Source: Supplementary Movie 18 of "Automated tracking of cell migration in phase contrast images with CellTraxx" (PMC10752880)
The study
The authors present CellTraxx, free software that finds and tracks unlabelled cells in phase contrast time-lapse images, and test it on several human cell lines and migration assays.

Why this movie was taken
It is one replicate of a comparison of PC-3 cells (human prostate cancer line) with and without hepatocyte growth factor (HGF, 50 ng/mL) in a wound healing assay. A confluent layer was scratched, washed and imaged (Incucyte S3, 10X). This is the HGF-stimulated sample; the legend's heading says "without HGF" but its text says HGF stimulated. Single panel, no fluorescence: grey is phase contrast. CellTraxx wound healing mode tracks cells at the wound's top and bottom edges, within set crop margins. Each coloured dot is a cell in a valid track; the coloured line is its path. Colours only separate tracks. One image every 5 min; the legend says 15 h, but the figure says 14 h, which fits 169 frames. Scale bar 100 µm.

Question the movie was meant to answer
How do HGF-treated cells at the edges of a scratch wound move over time, and can the software follow them?

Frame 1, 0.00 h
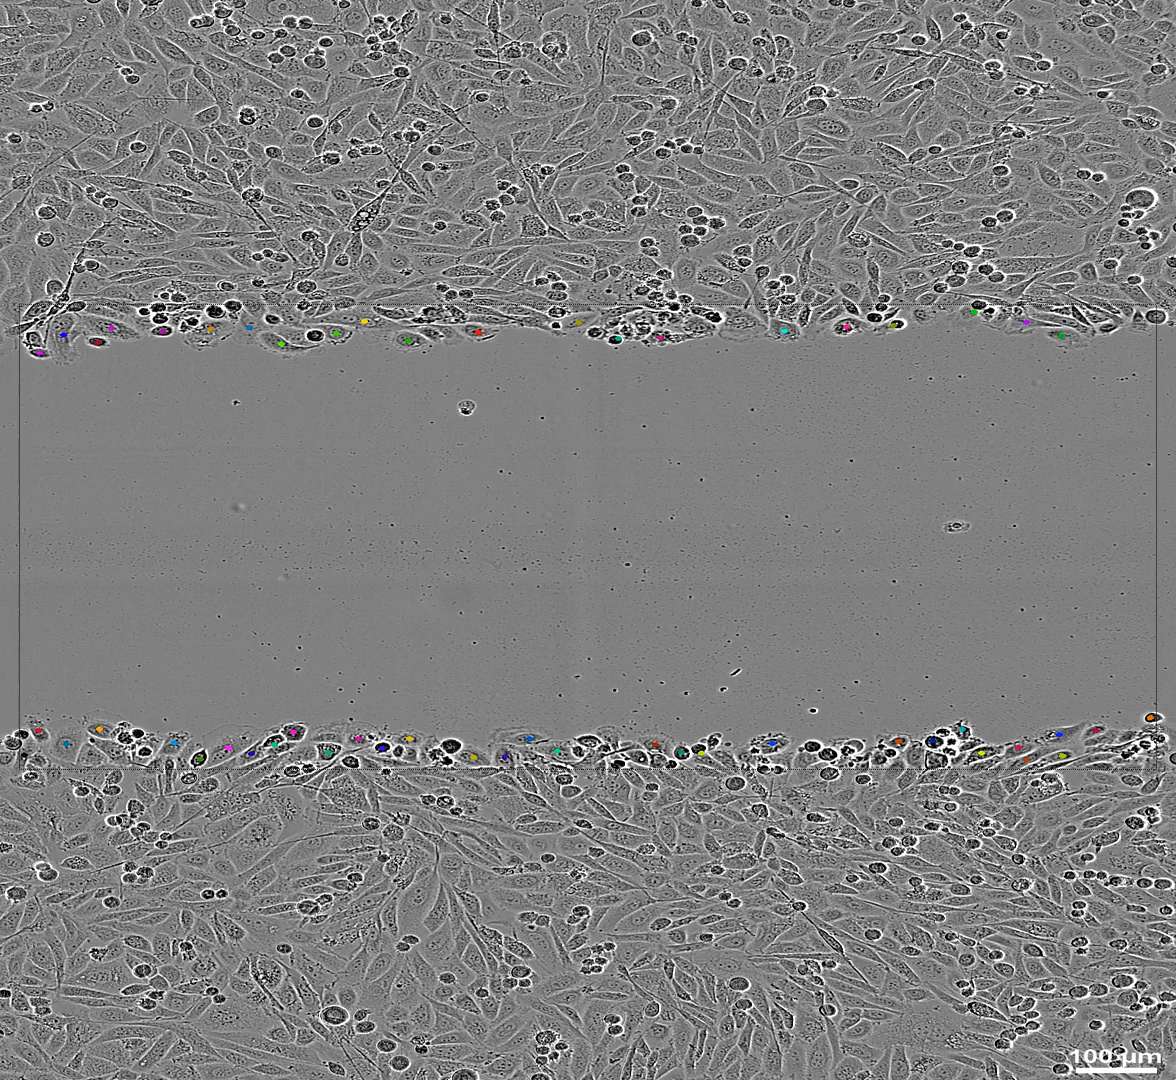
PC-3 cells, a line from a bone metastasis of human prostate cancer, form a crowded sheet here whose cells are mostly spindle-shaped or polygonal and loosely packed, with gaps and thin processes between neighbours. In such cells, crawling depends on Rac- and Arp2/3-driven actin growth pushing out a lamellipodium, new integrin adhesions gripping the substrate, and myosin pulling the rear forward. HGF binds the receptor MET, which in other epithelial and carcinoma cells signals through PI3K, MAPK and Rac to increase protrusion and loosen cell-cell contacts. The scratch frees one side of the edge cells from contact with neighbours, so the assay asks how fast and how directly HGF-treated cells use that free space.

At this moment migration has barely begun: the wound, several hundred micrometres wide, is almost empty, and its two margins are fairly straight. Many edge cells are still rounded and phase-bright, probably dislodged or injured by the scratch, though some round cells within the sheet could be dividing, loosely attached or dying. A few edge cells already lie flat with thin, ruffled margins facing the gap, an early sign of polarisation. The tracked cells have no paths yet, so direction and speed remain unknown.

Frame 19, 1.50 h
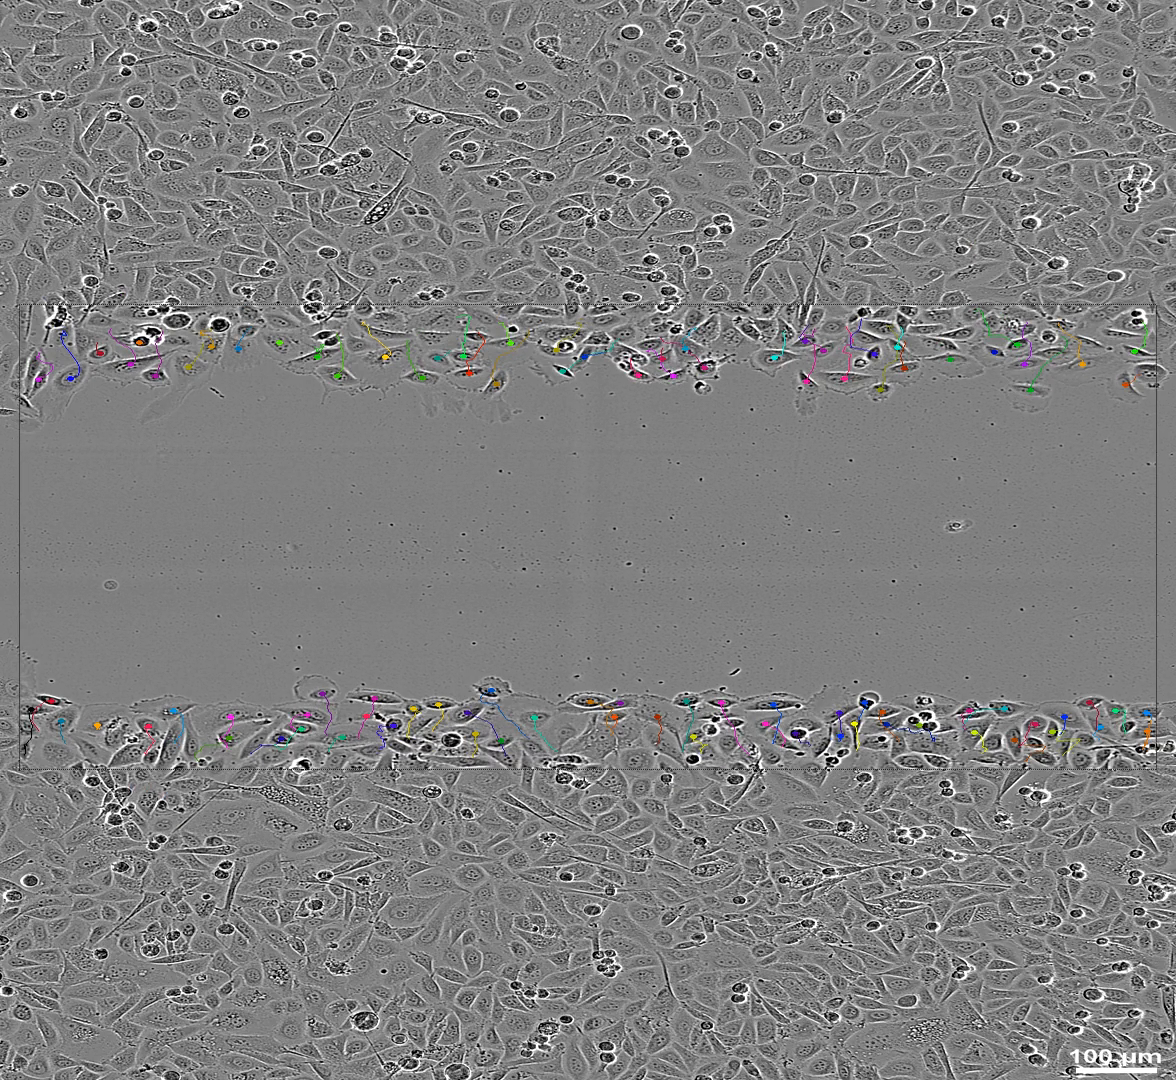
The edge cells have switched from recovery to crawling, and both margins are advancing into the gap. Spreading comes first: within about half an hour many rounded cells at the edge give way to flat ones, so much of the earlier rounding was probably reversible loss of adhesion rather than lethal injury, though some cells may have washed off. Thin, ruffled lamellipodia then fan into the free space, and cell bodies follow, with the fronts gaining roughly 40-50 µm by 1.5 h. This fits Rac-driven protrusion with new adhesions giving traction.

Most longer paths point into the wound, some obliquely, probably because neighbours suppress protrusion on the other sides. The cells advance as a loose, uneven front without scattering, so any HGF-induced weakening of contacts is not yet breaking up the margin. Behind it, many spindle-shaped cells have become broader and more polygonal, perhaps through renewed spreading after washing or MET signalling; this movie alone cannot separate the two.

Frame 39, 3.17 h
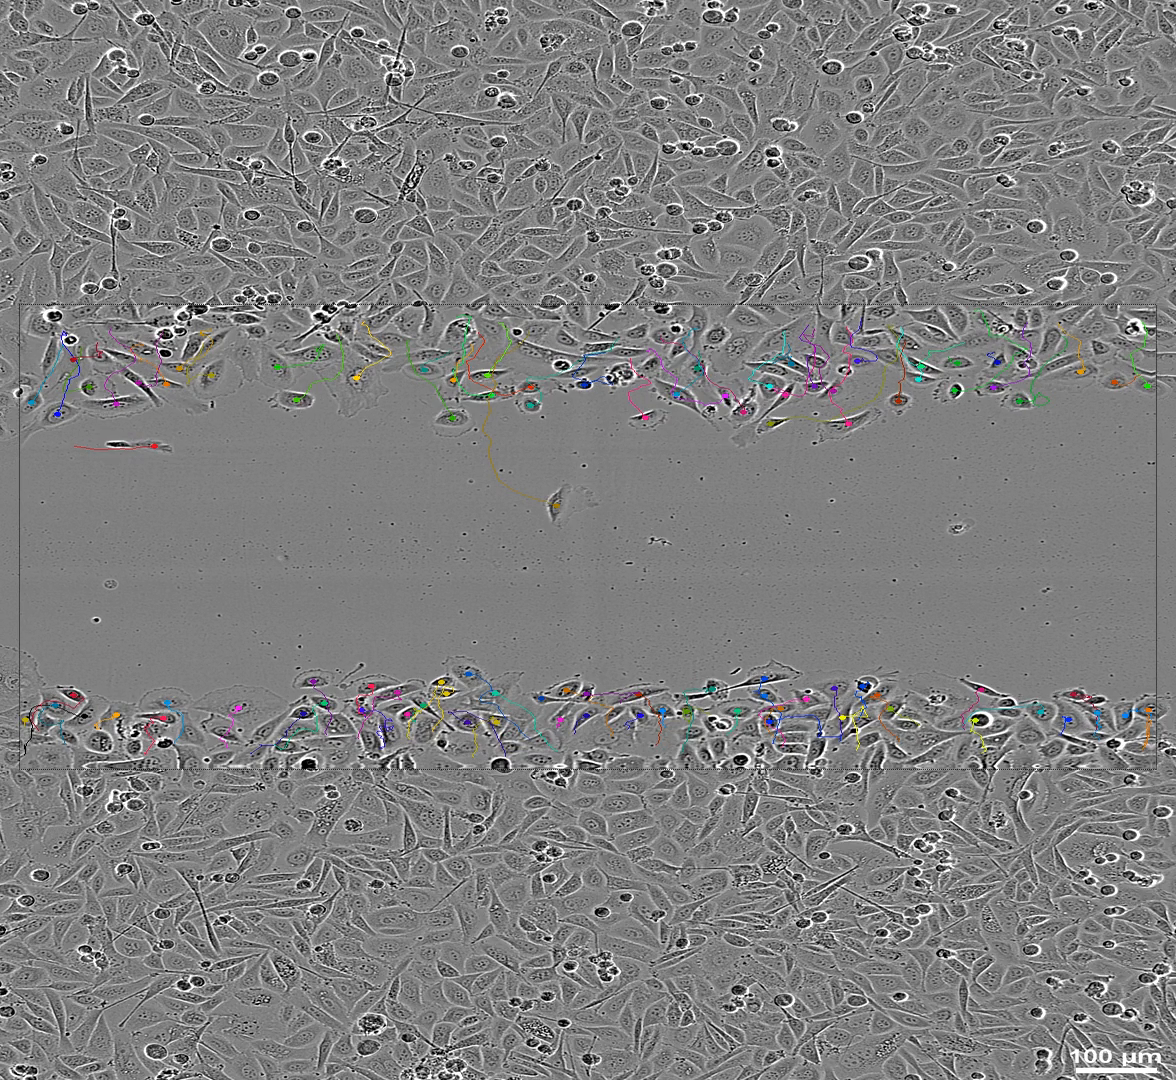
Individual cells are now breaking away from the margin, so the earlier picture of a front that was not scattering no longer holds. One cell leaves the upper margin by about 2.1 h and crawls more than 150 µm from its 1.5 h position by 3.17 h. It heads into the gap, its body becomes compact near 2.6 h, and it then turns through roughly 90° and ends crescent-shaped. Its broad lamellipodium stays spread throughout the turn and swings from facing across the gap to facing along it, so the cell steers one continuous Rac-driven front, probably, rather than collapsing it and building another. No neighbours are there to hold its direction. A second, elongated cell crawls parallel to the wound.

Cells still at the margin also steer independently: one travels over 100 µm sideways along the upper front. The upper front gains only about 30 µm and the lower less, so fast cell movement does not equal fast closure. HGF-driven loosening of contacts would fit this behaviour, but PC-3 cells already adhere weakly, and without the untreated control the cause stays open.

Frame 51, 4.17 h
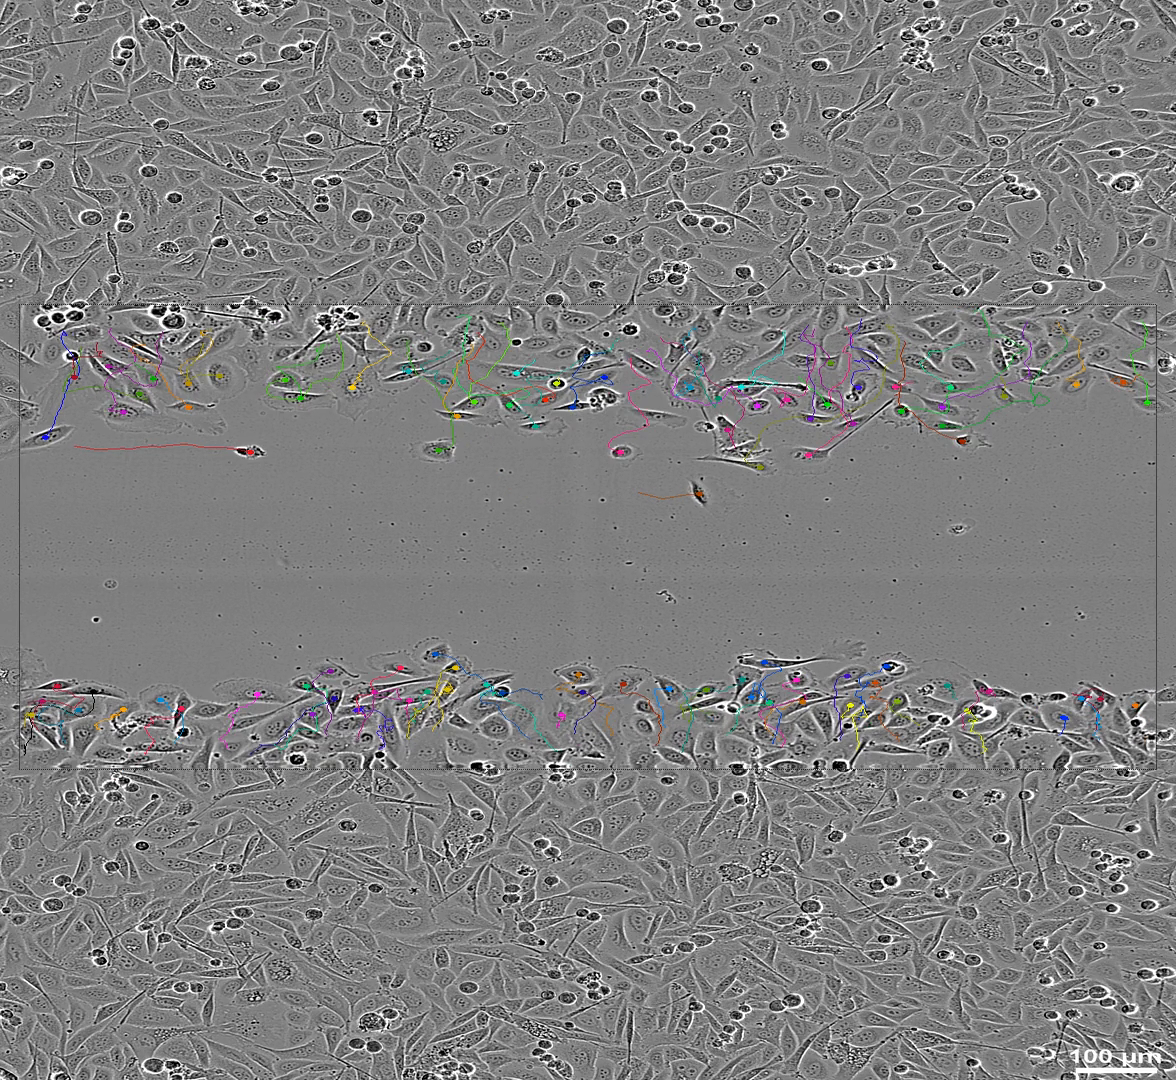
The two detached cells now crawl persistently, but along the wound rather than across it. The crescent-shaped cell stretches out, then becomes crescent-shaped again, covering about 165 µm on a nearly straight course; its short new path is a restarted track, not a new cell. The elongated cell travels about 110 µm the same way and ends compact, its tail pulled in and its surface blebbing. Such persistence without neighbours suggests a self-sustaining Rac-rich front with myosin contraction behind, a polarity known from other crawling cells.

More cells are loosening from the upper margin. One separates into the gap, draws into a compact shape near 3.67 h and has flattened again by 4.17 h, so its loss of adhesion was brief; another drags a long, thin tail still reaching back to the front, so its front advances faster than its rear adhesions or contacts release. The lower edge spreads broad lamellipodia, yet gains only about 15-25 µm in places. The gap is therefore being sparsely invaded more than closed by a cohesive sheet, which is compatible with HGF-driven scattering but does not prove it.

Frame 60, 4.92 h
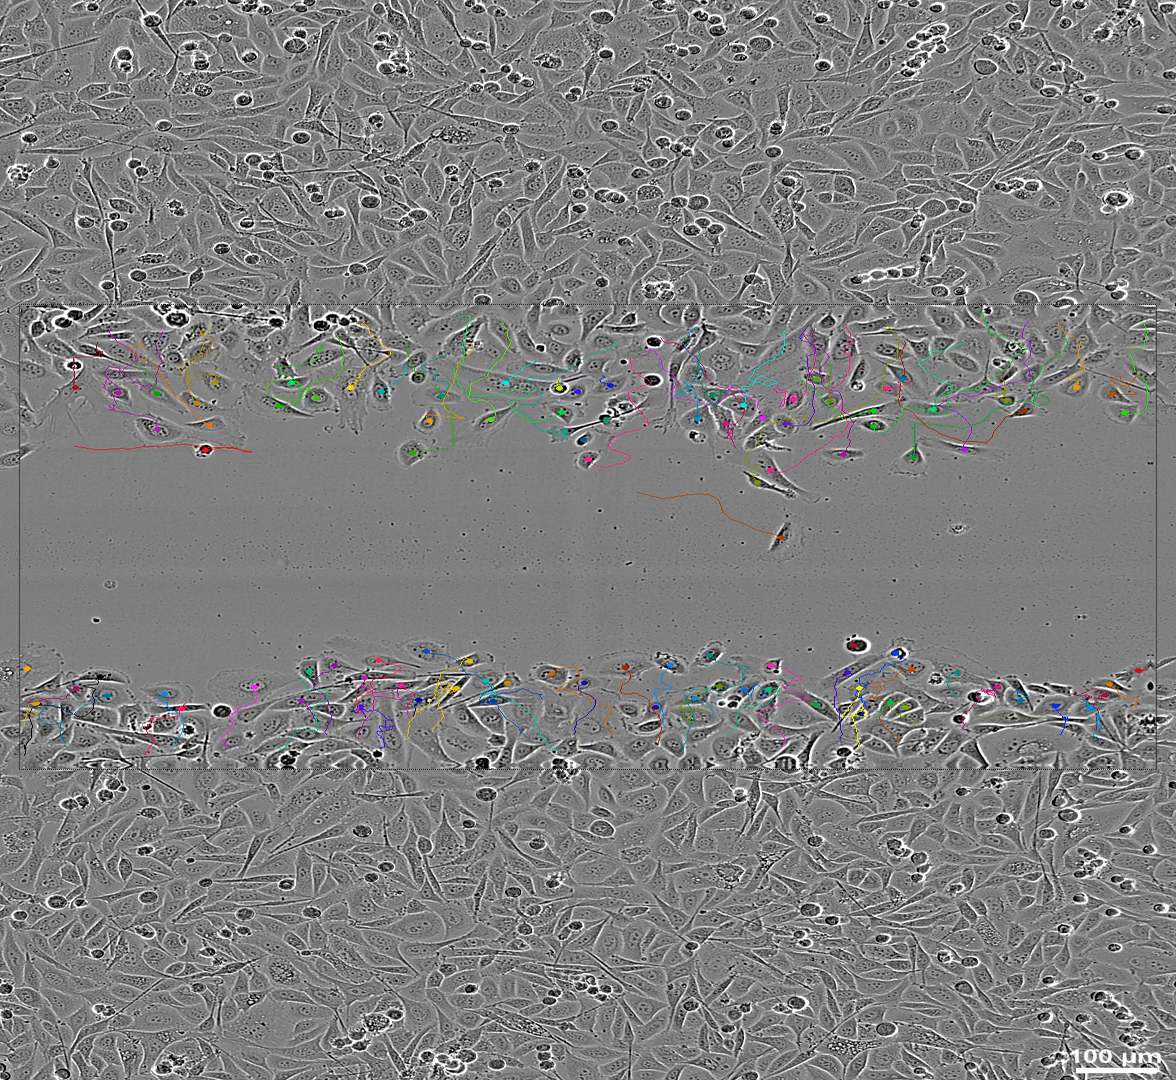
Polarity in the free cells proves temporary. The formerly elongated cell, persistent until now, is a compact, blebbing body whose blebs switch from its leading side to its old rear near 4.3-4.4 h; it then goes back roughly 50 µm along its own path. Blebs rather than a lamellipodium lead this reversal, so contractile pressure probably replaces Rac-driven protrusion. A spreading margin cell reaches it at about the same time, so contact may help set the new direction. The crescent-shaped cell also changes course, but without stalling: it bends deeper into the gap, narrows near 4.5 h, then rebuilds a broad lamellipodium and covers about 100 µm overall.

At the upper margin, the long-tailed cell frees its rear by about 4.67 h and shortens, fitting adhesion release and myosin contraction. A nearby cell fans out into the gap, while another turns sideways and back toward the sheet, so free space biases direction only weakly.

At the lower edge, an elongated cell lets go within one 5 min frame: its body apparently recoils about 80 µm toward the end of its long protrusion and becomes a phase-bright sphere between 4.42 and 4.50 h. It stays round, perhaps entering mitosis, though detachment is possible and no division is seen. This front barely advances.

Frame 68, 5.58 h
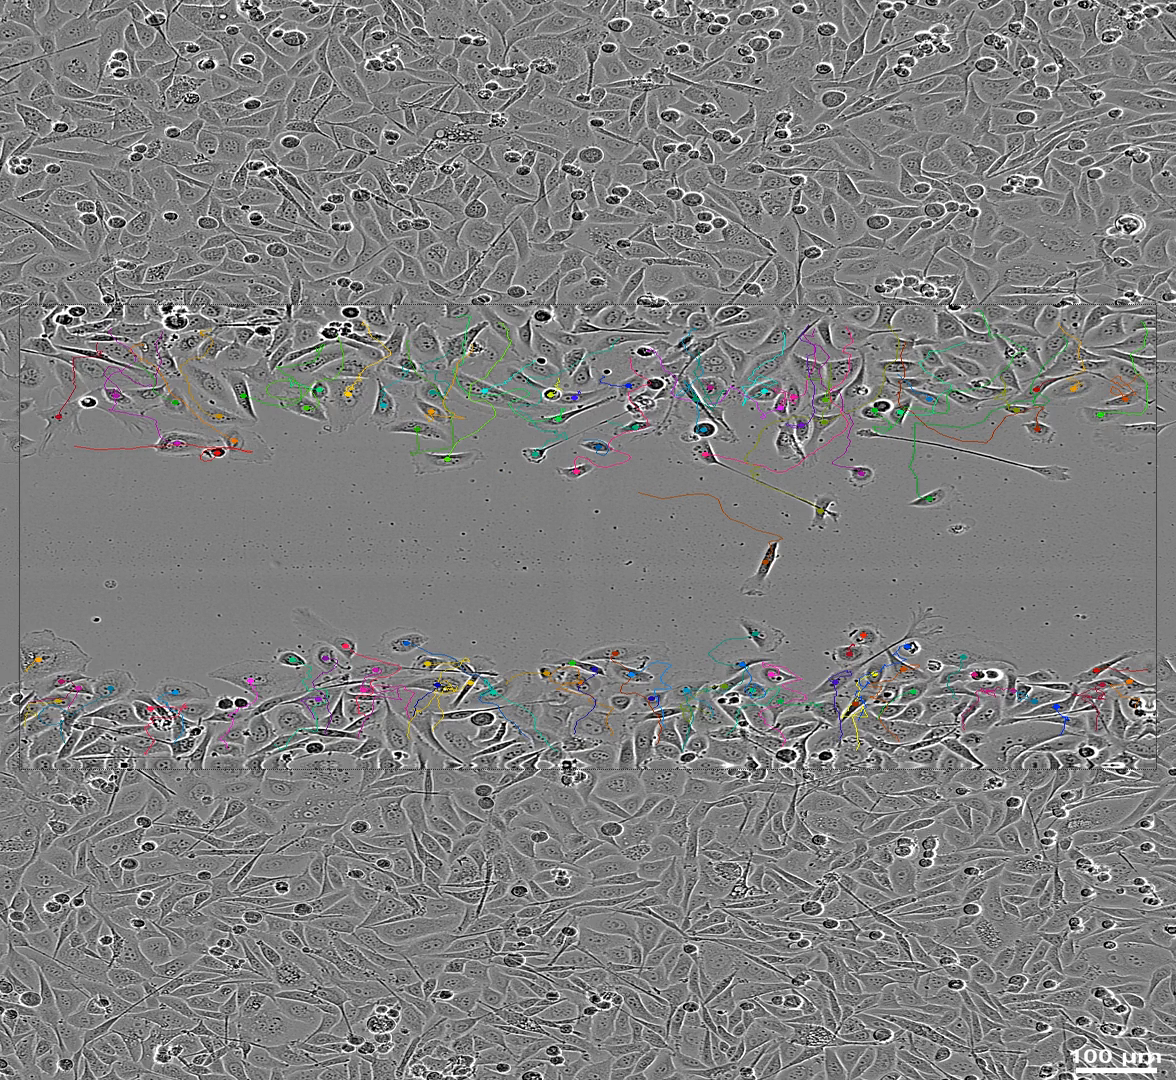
Division now accompanies migration: the sphere at the lower edge was a mitotic cell, as suspected. It splits into two touching daughters by about 5.25 h, roughly 45 min after rounding up, and both are flattening by 5.58 h as they readhere, so the wound edge also gains cells by division.

Detached cells show competing ends. One beside the upper margin stretches to about 240 µm because both ends move: a lamellipodium pulls away along the wound while the thin opposite end, briefly fanned out itself, also extends backward from about 5.1 h. Two opposed protrusions, each with its own adhesions, probably pull on one body. Nearby, two cell bodies move apart, one toward the sheet and one into the gap, joined by a process about 150 µm long. The sheetward cell had earlier pushed a protrusion into the gap, so the process is probably that protrusion, left anchored as its body withdraws.

The crescent-shaped cell narrows and points toward the lower edge but gains only about 30 µm, so reorienting costs it speed. Another cell frees itself from the upper front and crawls about 50 µm into the gap. The lower margin now joins in: one cell moves outward and another extends a branched protrusion, so loosening is no longer confined to the upper side.

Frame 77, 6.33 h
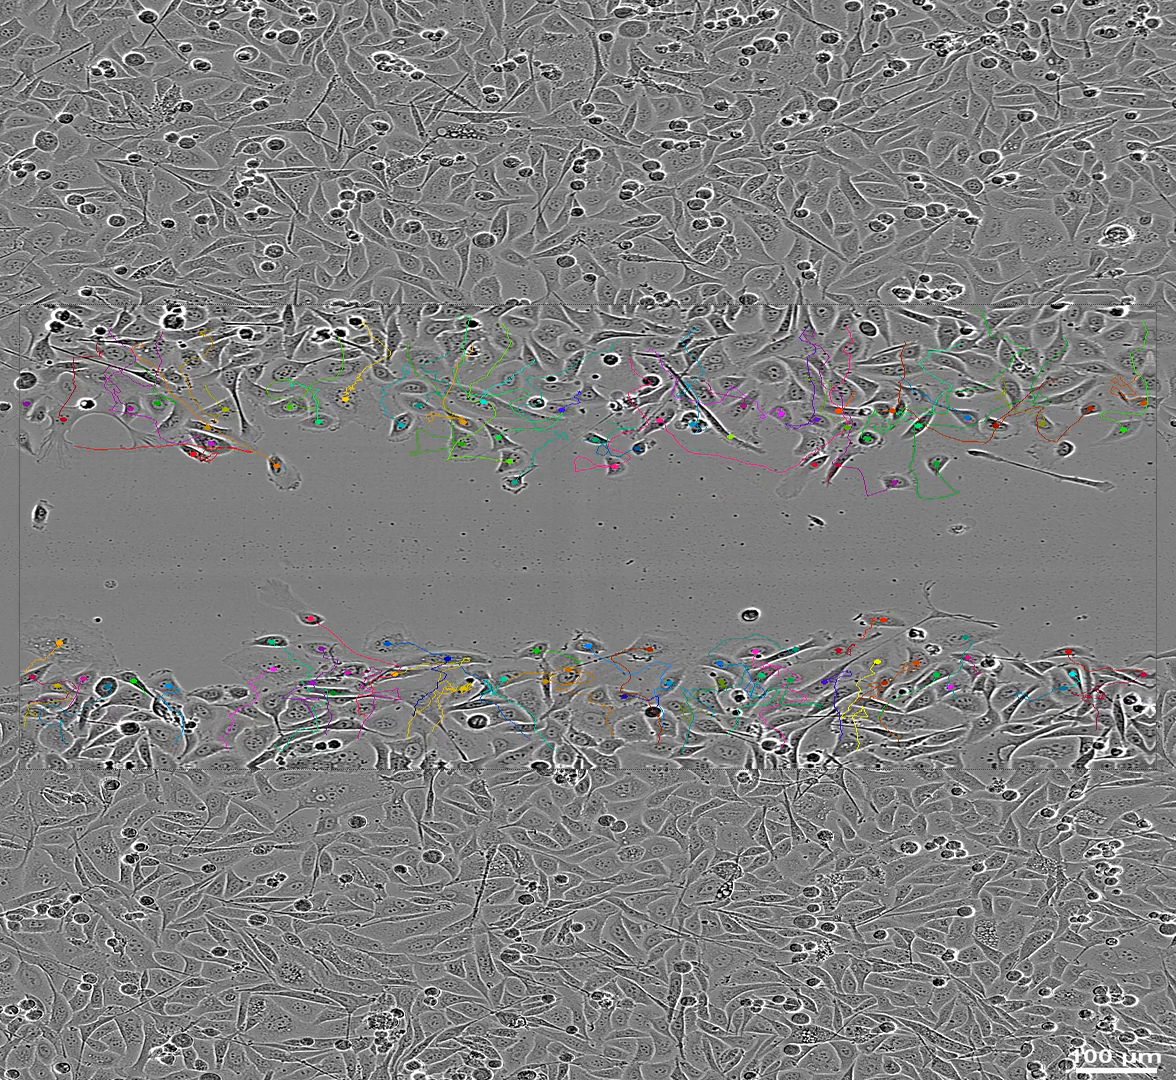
The overstretched cell beside the upper margin now resolves its tug-of-war in favour of one end. The end that had extended backward is drawn in by about 120 µm while the leading end gains only about 50 µm, so the cell shortens to roughly 170 µm. This fits adhesions releasing at the losing end and myosin pulling it in.

The joined pair loses its link by about 6 h. The body nearer the sheet keeps returning; the other also withdraws from the gap, leaving a thin piece that shrinks. That piece sits where the long process was anchored, so it is probably a protrusion tip torn off at strong adhesions. A further free cell turns back too, so invasion remains reversible.

The former crescent-shaped cell becomes compact, creeps toward the lower edge, then turns from a spindle into a phase-bright sphere between 6.25 and 6.33 h. Mitotic rounding is plausible, as in the earlier dividing cell, but detachment is not excluded.

That earlier cell's daughters flatten and move apart, one at the very front. Elsewhere on the lower margin, a cell follows its broad lamellipodium outward by about 50 µm, while the branched protrusion persists without its cell advancing.

